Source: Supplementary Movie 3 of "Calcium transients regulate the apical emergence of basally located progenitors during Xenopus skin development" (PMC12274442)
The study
The authors use the skin of Xenopus embryos to ask whether intracellular calcium plays a part when progenitor cells lying below the surface, such as those of multiciliated cells, move up, insert between the surface cells and enlarge their exposed (apical) area.

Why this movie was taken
It is part of the basic description of calcium in untreated embryos; no drug is mentioned for it. mRNAs for two markers were injected into the early embryo so as to label the future skin, and embryos were filmed live by confocal microscopy from about stage 19, when multiciliated cells are joining the surface. Magenta is membrane-GFP, marking cell outlines. Green is GECO-RED, a calcium sensor that is brighter when calcium rises (a red protein shown in green). Single panel. The printed clock runs from 0 to 3600 s over 121 frames, so about 30 s apart. No scale bar is visible in the frames supplied.

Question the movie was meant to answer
Does the calcium signal change in cells joining the surface, and how does it relate in time, if at all, to their apical area?

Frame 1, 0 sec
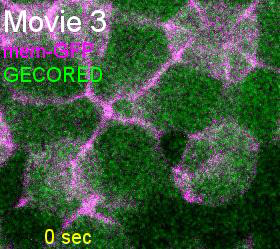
The embryonic skin of Xenopus has two layers: an outer sheet of mostly mucus-secreting goblet cells, joined by tight junctions, and an inner layer where multiciliated cell and ionocyte progenitors arise. In earlier work, these progenitors climb between the outer cells, wedge into vertices where several of them meet, and open a small apical face that actin-driven forces then enlarge. Calcium could influence this by tuning actin assembly or myosin contraction, so the experiment asks whether GECO-RED rises in a joining cell and whether any rise precedes, accompanies or follows growth of its apical area.

At the start calcium appears to be at a resting level: GECO-RED is dim and diffuse through most cells, and no cell or junction is flashing. Modest differences between cells may only reflect uneven mRNA inheritance or depth relative to the focal plane. Membrane-GFP outlines broad, probably goblet cells, and concentrates where they meet. At one such meeting point it encloses a very small profile, and at another it forms a dense patch; either could be a progenitor beginning to emerge, though piled-up membrane would look similar. A rounded, membrane-rich cell beside a small dark profile may be another joining cell, but a single frame cannot establish identity or expansion.

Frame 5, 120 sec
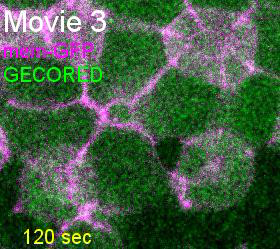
The epithelium stays at calcium rest through these two minutes: no cell's GECO-RED rises above frame-to-frame noise, and no wave passes between neighbours. The tiny profile at the goblet-cell vertex persists in every frame, so it is a stable structure, which favours a small inserted apical face over a chance pile-up of membrane. Its membrane-GFP rim looks more continuous by the end, but its area changes by less than a tenth, within frame-to-frame variation, and the sheet's slight drift could have brought the rim into better focus. If it is a joining cell, two minutes are too short to tell whether it is holding its place or already enlarging slowly, and its calcium is not visibly rising.

The dark profile beside the rounded cell also persists, becoming more wedge-shaped as its neighbours' borders shift slightly. Its low GECO-RED cannot be read as low calcium, because a cell that inherited little sensor mRNA would look the same. The rounded cell's membrane signal is patchier in its middle, without clear spreading.

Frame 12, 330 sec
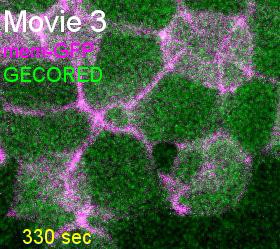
The small profile at the goblet-cell vertex is enlarging while calcium stays at rest. The area inside its membrane-GFP rim is about a quarter larger at 330 s than at 0 s, a gain of only a few per cent per minute that is easily lost between neighbouring frames. If this is a joining cell, as its persistence suggests, its apical face has probably begun to open, although a small depth change could add to the gain. No cell's GECO-RED climbs and holds above its own resting level, this one included; a calcium pulse shorter than the 30 s sampling could be missed. The rim facing the larger goblet cell closes clearly by 150–180 s, then fades again, probably through focus or weak membrane-GFP.

The dark profile becomes slightly smaller while its outline varies between wedge and rounder shapes, suggesting borders shifting under neighbours' pull rather than opening. Below it, the membrane-rich strip beside the rounded cell broadens and looks more branched by 300–330 s. Membrane there may be folding or rearranging, but a slight change in depth could also explain it.

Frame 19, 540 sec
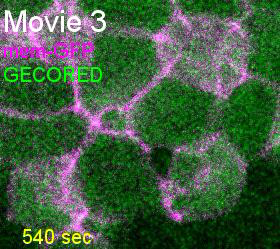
The small profile at the goblet-cell vertex keeps the apical area it gained in the first minutes, adding only a few per cent, and refines its border while calcium stays at rest. GECO-RED is even and steady in the goblet cells and in the profile, with no sustained rise or wave. From about 420 s membrane-GFP marks a distinct spot at the profile's far corner, where it meets the junction between two goblet cells, and the spot persists to 540 s. The profile looks rounder than at 330 s, perhaps because its corners are becoming better-defined tricellular contacts, as expected of an inserted cell. It is now about 30% larger in area than at 0 s, so slow expansion is under way at resting calcium, unless the focal plane is also changing how much of the face is seen.

The dark profile alternates between round and wedge shapes and does not grow. Beside the rounded cell, the membrane-rich strip intermittently curls around a tiny pocket, which could be a membrane fold or another small cell face; its changing visibility leaves this unresolved.

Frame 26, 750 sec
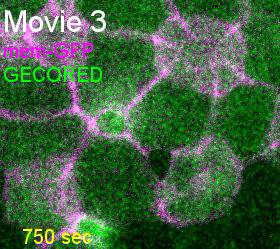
The first calcium rise has begun, and it is centred on two cells that look as if they are joining the surface. GECO-RED is at rest in the small profile at the goblet-cell vertex through 720 s, then about 40% brighter at 750 s, so calcium climbed within one 30 s interval, fast enough for store release or channel influx. A second small profile, at the membrane-rich vertex on the far side of the goblet cell below, brightens even more in the same interval. The goblet cell between them does not change, which argues against a wave crossing the outer layer; a shared cue, coupling in the inner layer or coincidence remain possible.

A halo spreads two to three profile radii from the first profile, mainly under the goblet cells above it and to its right, and stops near the border with the goblet cell below. It is probably the joining cell's wider body lying beneath its neighbours, although a local goblet response could look similar. In other Xenopus embryos, such bursts occur mostly in multiciliated cells and occasionally in other intercalating cells (PMC11942550), which supports this identity without proving it.

Expansion began before this rise. The first profile grows by about 15% between 540 and 720 s and is then already about one and a half times its area at 0 s; the second profile's pocket also looks wider at 720 s than in the first few minutes. The dark profile and rounded cell do not respond.

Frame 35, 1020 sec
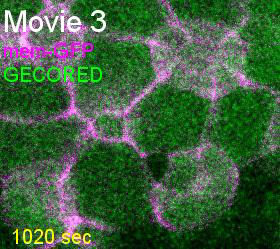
The calcium rise was a brief pulse. By 780 s GECO-RED in the small profile at the goblet-cell vertex is back at rest, and it stays there through 1020 s; the second profile across the goblet cell also returns by 780 s in the part not covered by the printed clock. Calcium was therefore visibly raised for less than about a minute. Such quick recovery implies that calcium entry or release shut off while pumps probably returned calcium to the ER or outside the cell. With 30 s sampling, the pulse's true peak and duration are unknown, and so is which cell fired first. The halo vanishes with the pulse, consistent with a shared source but not proving one.

The first profile keeps enlarging, by about 16% in area from 720 to 1020 s, which brings it to roughly 1.7 times its size at 0 s. Its diameter grows at about the same pace as before the pulse, so the pulse neither starts expansion nor clearly speeds it up. In other work, forced calcium entry makes multiciliated cells briefly contract their apical surface (PMC11942550); here no shrinkage is resolved at 750 or 780 s, although a small, quick contraction could be missed. The dark profile and rounded cell remain without a calcium rise.

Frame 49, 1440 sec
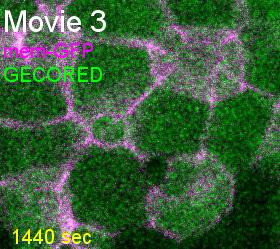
The joining cell at the goblet-cell vertex is expanding its apical face with calcium at rest. The area inside its rim grows by about a quarter between 1020 and 1440 s, to a little over twice its size at 0 s, as the flattened profile becomes deeper and wider. Its rim moves outward on all sides, as expected if the cell's own apical actin pushes its neighbours aside, which earlier work favours for small multiciliated faces (PMC8270640); reduced pull from the neighbours or a small focus change could contribute. At its inner end, the dense membrane-GFP patch that joined it to the goblet vertex thins, so the growing face may be opening that vertex.

GECO-RED stays at rest throughout, with the values at 1440 s inside normal variation. The second profile shows no renewed pulse in the part the printed clock leaves visible. The dark profile rounds again and stays small, while the rounded cell's membrane-rich strip curls into a broader lobe, still consistent with folding or depth.

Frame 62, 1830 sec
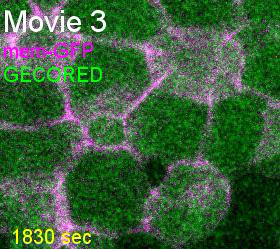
The joining cell at the goblet-cell vertex continues to expand, gaining nearly a fifth in apical area between 1440 and 1830 s and reaching about two and a half times its size at 0 s. Its profile is compact and round at 1710 s, then broader with four clear corners by 1830 s, so tension along its junctions may be shaping it as well as outward pressure. By about 1680 s the dense membrane patch at its inner end has resolved into two separate corners with a thin rim between them. The cell now faces the goblet cell on that side directly, as expected when an inserting cell pries a shared vertex open. Its border with the larger goblet cell becomes a straighter, more continuous membrane-GFP line, consistent with a tightening contact or better focus.

Calcium stays at rest in this cell and its goblet neighbours. Growth here therefore proceeds without visibly raised calcium, though pulses shorter than the sampling could be missed. The second profile lies mostly behind the printed clock and at the edge of the field, so its calcium can no longer be followed well.

The rounded cell's membrane-rich lobe opens out, leaving a smoother rim beside the still-small dark profile, which favours a transient fold or depth change over a separate cell face.

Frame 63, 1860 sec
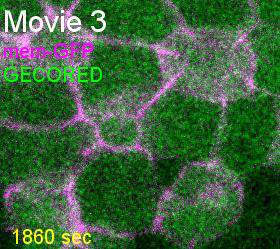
The skin shows no new calcium or expansion event in these 30 s. The cells shift sideways together and keep the same neighbours, so this is movement of the embryo or its mount rather than cells crawling or exchanging contacts. The rounded membrane-GFP rim now visible beyond the lower goblet cells was carried into view and is not a newly emerging cell.

The joining cell at the goblet-cell vertex keeps the apical area it had at 1830 s, to within a few per cent. Its gain therefore survives the shift, and 30 s is too short for its slow growth to show. GECO-RED stays near rest in this cell and in the goblet cells around it; the second profile is too close to the edge of the field and the printed clock to judge. The joining cell's border with the larger goblet cell looks diffuse again, so the sharper line at 1830 s was probably better focus rather than a tightening contact. The dark profile becomes less dark and its edges blur, which suggests that the shift also changed the depth slightly.

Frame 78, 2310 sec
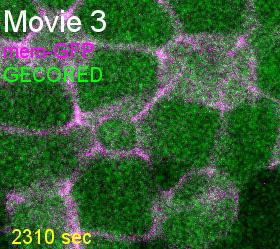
The joining cell at the goblet-cell vertex keeps expanding its apical face, by about a fifth between 1860 and 2310 s, to more than three times its area at 0 s. Its outline swings between wide and flattened at 2010–2220 s and rounder and deeper at 2310 s, but the area rises through these shape changes, so neighbours' pull may alter its shape without stopping its growth. GECO-RED shows no second pulse here or in the goblet cells. A regular rhythm with a period of a few minutes is therefore unlikely in this cell, unless pulses fall between samples. The second profile can no longer be followed.

Diffuse membrane-GFP flanking the face becomes a better-bounded band on its upper side, most clearly at 2220–2310 s, with a fainter pocket on its left. This may be the joining cell's wider body beneath the surface, where the calcium halo appeared, or the goblet cells' sloping side walls, brought out by a small depth change.

The rounded cell's membrane strip arches again around a darker pocket, so this is a recurring feature. The dark profile loses its sharp edge and begins to merge with a dim wedge between the goblet cells.

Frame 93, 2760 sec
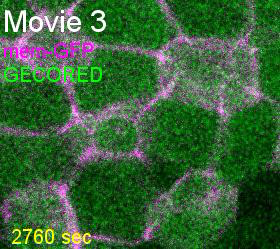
The joining cell at the goblet-cell vertex is still expanding, by about 14% between 2310 and 2760 s, although its changing shape hides this from moment to moment. The face flattens at 2460–2610 s and rounds again by 2700–2760 s, ending more than three and a half times its area at 0 s. GECO-RED stays near rest in this cell and its goblet neighbours, with no second pulse. About 2,000 s after the one recorded pulse, growth is steady with no sign of a delayed burst, as expected if it is driven by a process that does not need continuously raised calcium.

Its lower-left corner also changes: membrane-GFP there forms a broader patch reaching toward the adjoining goblet junction from about 2520 s, probably contact remodelling or sloping membrane seen at a different depth. The band above the face persists, so it is a real structure, perhaps the joining cell's buried body or the goblet walls.

The rounded cell's pocket becomes less distinct again by 2760 s, and the dark profile is now a blurred, less dark patch.

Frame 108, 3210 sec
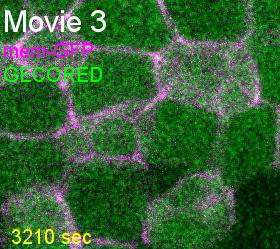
The joining cell at the goblet-cell vertex is enlarging its face and changing its borders while calcium stays at rest: GECO-RED shows no second pulse here or in the goblet cells. Its apical area grows by about 13% between 2760 and 3210 s, to roughly four times its size at 0 s. The membrane-GFP patch at its lower-left corner spreads into a line from about 3000 s, so the lower border reaches further toward the adjoining goblet cell. On the upper side, the band and goblet junction form a straighter line, while the rim between them and the round profile fades into mottled membrane by 3210 s.

The cell may therefore be broadening its contact with its neighbours, and its true outline could be the larger, angular territory. But a focal plane grazing sloping goblet walls or the cell's buried body would also make the rim fade, so the exact area is less certain here than earlier. The growth comes some 35–40 minutes after the only recorded pulse.

The rounded cell regains a smoother rim as its pocket fades, again favouring a fold or depth change. The dark profile has faded into a dim wedge between the goblet cells and the rounded cell.

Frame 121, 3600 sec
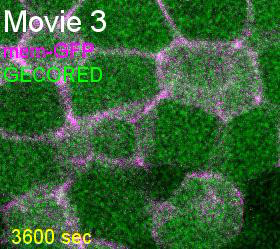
The joining cell at the goblet-cell vertex ends the hour with a much larger apical face and resting calcium. Its area rises by a further tenth or so between 3210 and 3600 s, to between four and five times that at 0 s; its diameter has roughly doubled. The rim reappears by 3270 s, blurs around 3480 s and is distinct again at 3600 s, so it is a lasting border, though less crisp than before. GECO-RED shows no second pulse here or in the goblet cells. The mottled membrane-GFP territory around the profile persists, probably as sloping goblet walls or the joining cell's wider body.

The rounded cell becomes smoother and rounder on its far side by 3540–3600 s, while its membrane strip curls again beside the dim wedge that has replaced the dark profile, consistent with a recurring fold or depth change.

Over the hour, then, calcium rose briefly in two candidate joining cells, while at the vertex the apical face widened steadily before and after the pulse. That order permits a supporting role for calcium, but it shows that this expansion began without a recorded pulse and continued at resting calcium.

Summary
In the Xenopus skin, multiciliated cell and ionocyte progenitors leave the inner layer, wedge between outer cells at vertices, and, in earlier work, enlarge an apical face using actin-driven forces. Here, one small profile already sits at a goblet-cell vertex at 0 s and is probably such a joining cell. It is about one and a half times larger in area by 720 s, with GECO-RED at rest. At 750 s calcium rises within one 30 s interval in this cell and in a second candidate across a quiet goblet cell. By 780 s both are at rest. No second pulse is seen in the first cell or elsewhere in the visible sheet; the second candidate is partly behind the printed clock and later leaves view.

The first profile keeps widening: about twice its starting area at 1440 s, three times at 2310 s and between four and five times at 3600 s. Two neighbouring goblet cells change by about a quarter or less in the same direction, so this is probably slow apical expansion, although a gradual depth change may contribute.

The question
The movie answers it partly. Calcium does change in likely joining cells, as a single pulse visible in one frame and so raised for under about a minute. Apical area changes on a much slower scale: the diameter roughly doubles in an hour at a nearly constant pace. That pace is similar in the 12 minutes before the pulse and the 12 minutes after it, then eases a little late on. The pulse therefore falls within ongoing expansion and neither starts it nor visibly speeds it up. It could still reorganise apical actin: in other work, bursts in multiciliated cells make existing actin structures fuse and extend through myosin, while blocking IP3 receptors spares long-term apical expansion (PMC11942550). One measured cell, one pulse, unconfirmed identity and 30 s sampling cannot show whether calcium is needed, whether an earlier pulse preceded filming or whether briefer pulses were missed.

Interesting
1. Two candidates fired in the same interval while the goblet cell between them stayed unchanged. They may share a cue or be coupled through the inner layer. I am confident of the timing to 30 s, but coincidence is possible. Faster imaging of many pairs, with and without gap-junction blockers, would test this.

2. The joining cell seems to open its vertex from both ends. The dense membrane patch at its inner end thins and by about 1680 s resolves into two corners, and the goblet–goblet junction at its far corner shortens to roughly half to two-thirds. The cell may enlarge by unzipping or displacing these contacts. My confidence is moderate for the patch and low to moderate for the junction, because its visible length varies with focus. A tight-junction marker in z-stacks, plus laser cuts of this junction, would separate growth from tilt.

3. The calcium halo at 750 s reaches well beyond the small apical face, mainly under the goblet cells above and to the right, and overlaps where a mottled membrane territory later becomes distinct. The joining cell probably has a wide body beneath its neighbours while its apical face is still small. My confidence is moderate, because a local goblet response is not excluded. Z-stacks with a sensor expressed only in multiciliated cells would decide.

